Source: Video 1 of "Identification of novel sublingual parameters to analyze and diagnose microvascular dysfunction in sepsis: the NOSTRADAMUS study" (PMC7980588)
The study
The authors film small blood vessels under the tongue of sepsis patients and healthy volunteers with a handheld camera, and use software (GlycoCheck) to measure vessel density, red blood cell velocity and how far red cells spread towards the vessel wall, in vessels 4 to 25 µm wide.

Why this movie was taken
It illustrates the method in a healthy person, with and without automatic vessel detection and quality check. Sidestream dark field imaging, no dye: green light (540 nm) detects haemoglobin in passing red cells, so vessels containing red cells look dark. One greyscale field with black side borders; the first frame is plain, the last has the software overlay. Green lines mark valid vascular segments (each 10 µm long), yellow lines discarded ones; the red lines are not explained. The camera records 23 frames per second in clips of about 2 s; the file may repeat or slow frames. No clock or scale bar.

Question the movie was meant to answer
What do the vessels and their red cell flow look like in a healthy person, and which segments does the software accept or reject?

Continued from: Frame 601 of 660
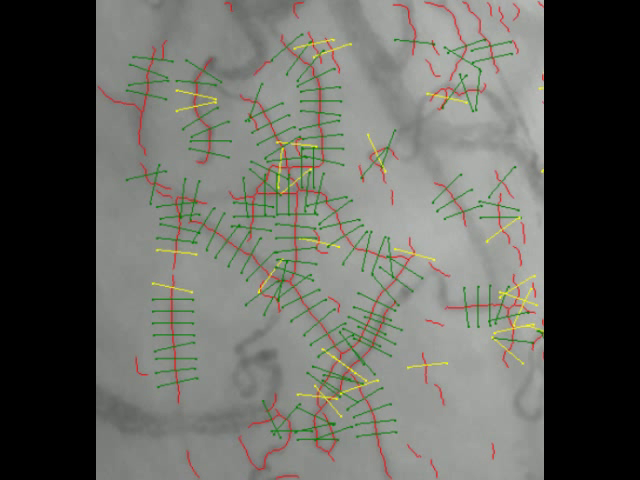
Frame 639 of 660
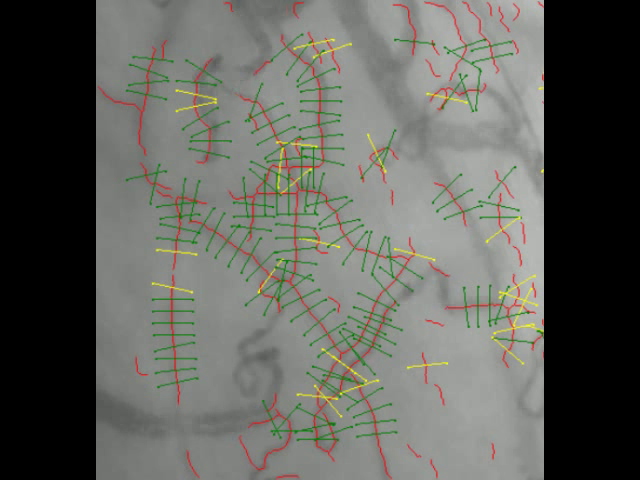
Red cells continue along fixed paths through a single pass of the replayed clip. A plasma gap again runs from the junction round the coil, which is filled once more by the end. In the twisted vessel, a gap comes up the thin feeding capillary late in the interval and reaches the upper curve at frames 637–639, so the curve, a smooth column until then, ends parted from its dark bend. The parting is therefore a gap passing through, not a lasting loss of cells.

Beyond the hairpin's knot, a diffuse bridge of cells nearly joins it to the hooked vessel. The trunk descending from the junction pales in patches along its lower stretch without losing its path. All this repeats earlier passes.

The view dims as the pass advances, so the hooked vessel's darker look is not evidence of more cells, and the horizontal trunk's softer margins may be slight defocus. The capillary above the central junction again lies beside its detected line: the tissue or camera has drifted, while acceptance and rejection still describe only the paused moment.

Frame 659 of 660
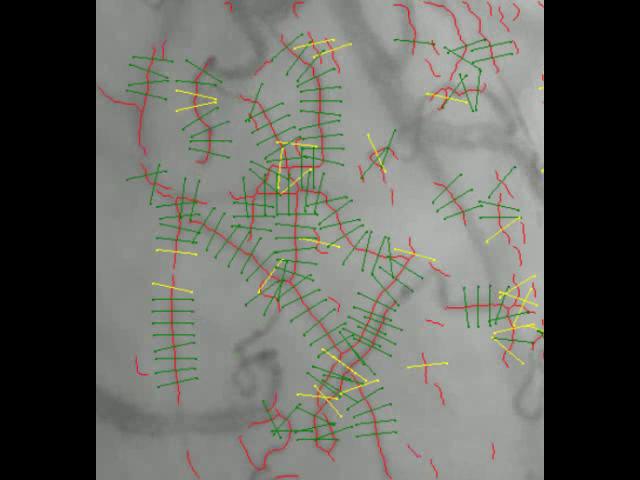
Red cells keep passing in trains until the clip restarts between frames 653 and 655. In the twisted vessel the plasma gap leaves along the upper curve (641–645), the column closes behind it (647–649), and a second gap breaks the curve into beads by 653. In the coil, another gap passes from the junction round to the limb above the broad vessel. At the join the curve becomes continuous, the tissue brightens and shifts, and the capillary above the central junction returns beneath its detected line; the hooked vessel pales only with its surroundings. This matches the earlier joins, so it is not a surge of flow.

All the motion therefore comes from one clip of about 2 s. It shows open vessels supplied by uneven trains of cells, moving from thin feeding limbs to thicker draining ones, with no visible lasting blockage, as expected in a healthy person. It cannot establish longer-term stability. The accepted and discarded segments never changed: they sample one moment, the clip's opening frame, chiefly the thinner, better-filled vessels.

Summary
In this healthy mucosa, thin, twisted capillaries carry red cells in uneven trains, while broader trunks, probably venules, carry many cells side by side. Because only haemoglobin gives contrast, a capillary fades when plasma passes and darkens when cells return, along an unchanged path. Individual gaps can be followed: down the hairpin's narrow limb, round the loop and up its broad limb (frames 135–143); from the junction through the coil toward the broad vessel beneath (147–159); and from a thin capillary into the twisted vessel and out along its thicker curve (11–19). In each, blood runs from a thin feeding limb to a thicker draining one.

All motion comes from one clip of about 2 s, replayed with joins near frames 32, 88, 144, 200, 430, 488, 542, 598 and 654. Changes across a join are not flow. The image pauses from about 230; the overlay appears near 266 on the clip's opening frame, and playback resumes near 376. Each pass also dims and drifts by about 4 µm, which explains some apparent darkening and misplaced segments.

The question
Largely answered. Frames 1 and 147 show a dense, branching network whose capillaries mostly fill with cells, and motion between joins shows intermittent trains without visible lasting blockage. Direction is clear in three capillaries. Speed is approximate: if a pass lasts 2 s and segments are 10 µm apart, the fast gaps move at about 1 mm/s in feeding limbs, and one neighbouring capillary at about 0.2 mm/s. A published median from similar software is about 0.1 mm/s in healthy capillaries (PMC7556767), so absolute values need care; the roughly sevenfold difference within one clip does not depend on the assumptions.

Frames 267 and 277 answer the acceptance question well. Accepted segments outweigh discarded ones about four to one, crowding along the hairpin limbs, the central junction and thin, well-filled capillaries. Discarded ones lie near crossings, close-set limbs, the blurred right margin, a cell-poor stretch of the long left capillary and some apparent false detections. The broadest trunks (about 20–25 µm), coil and hooked limb are mostly unmarked. The movie does not show the rules; other work describes a first-frame contrast test (PMC8761653), which fits. The segments stay fixed to the end.

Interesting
1. Neighbouring capillaries differ in speed about sevenfold and empty out of step (hairpin and coil against the capillary above the central junction, frames 51–67 and 135–159). Branch points may share cells and plasma unevenly, as shown elsewhere (PMC6750893), or resistances may differ. The speed difference is clear, the cause uncertain. Longer recordings tracking cells through each junction, with arteriole diameter, could separate these.

2. Travelling gaps are short and have denser cells just upstream (frames 23–25). White cells slower than red cells do this in other capillaries (PMC5871877); simple plasma gaps are the alternative. The pattern is visible, the identity a guess. Faster imaging with a white-cell label in an animal would test it.

3. The horizontal trunk sometimes shows a pale lengthwise streak between dark streams (frames 37, 547). Streams from joining vessels may stay unmixed. I am moderately confident, since the streak varies within a pass, but overlap or focus could contribute. High-speed imaging at several depths, with labelled plasma, would test this.

4. In the paused frame, the capillary feeding the twisted vessel is traced only where its column is darker (frame 277). Measured density may therefore reflect momentary filling as well as vessel number. This is likely but rests on one detection frame. Repeating detection across a stabilised clip and comparing it with a plasma-labelled vessel map in an animal would test it.

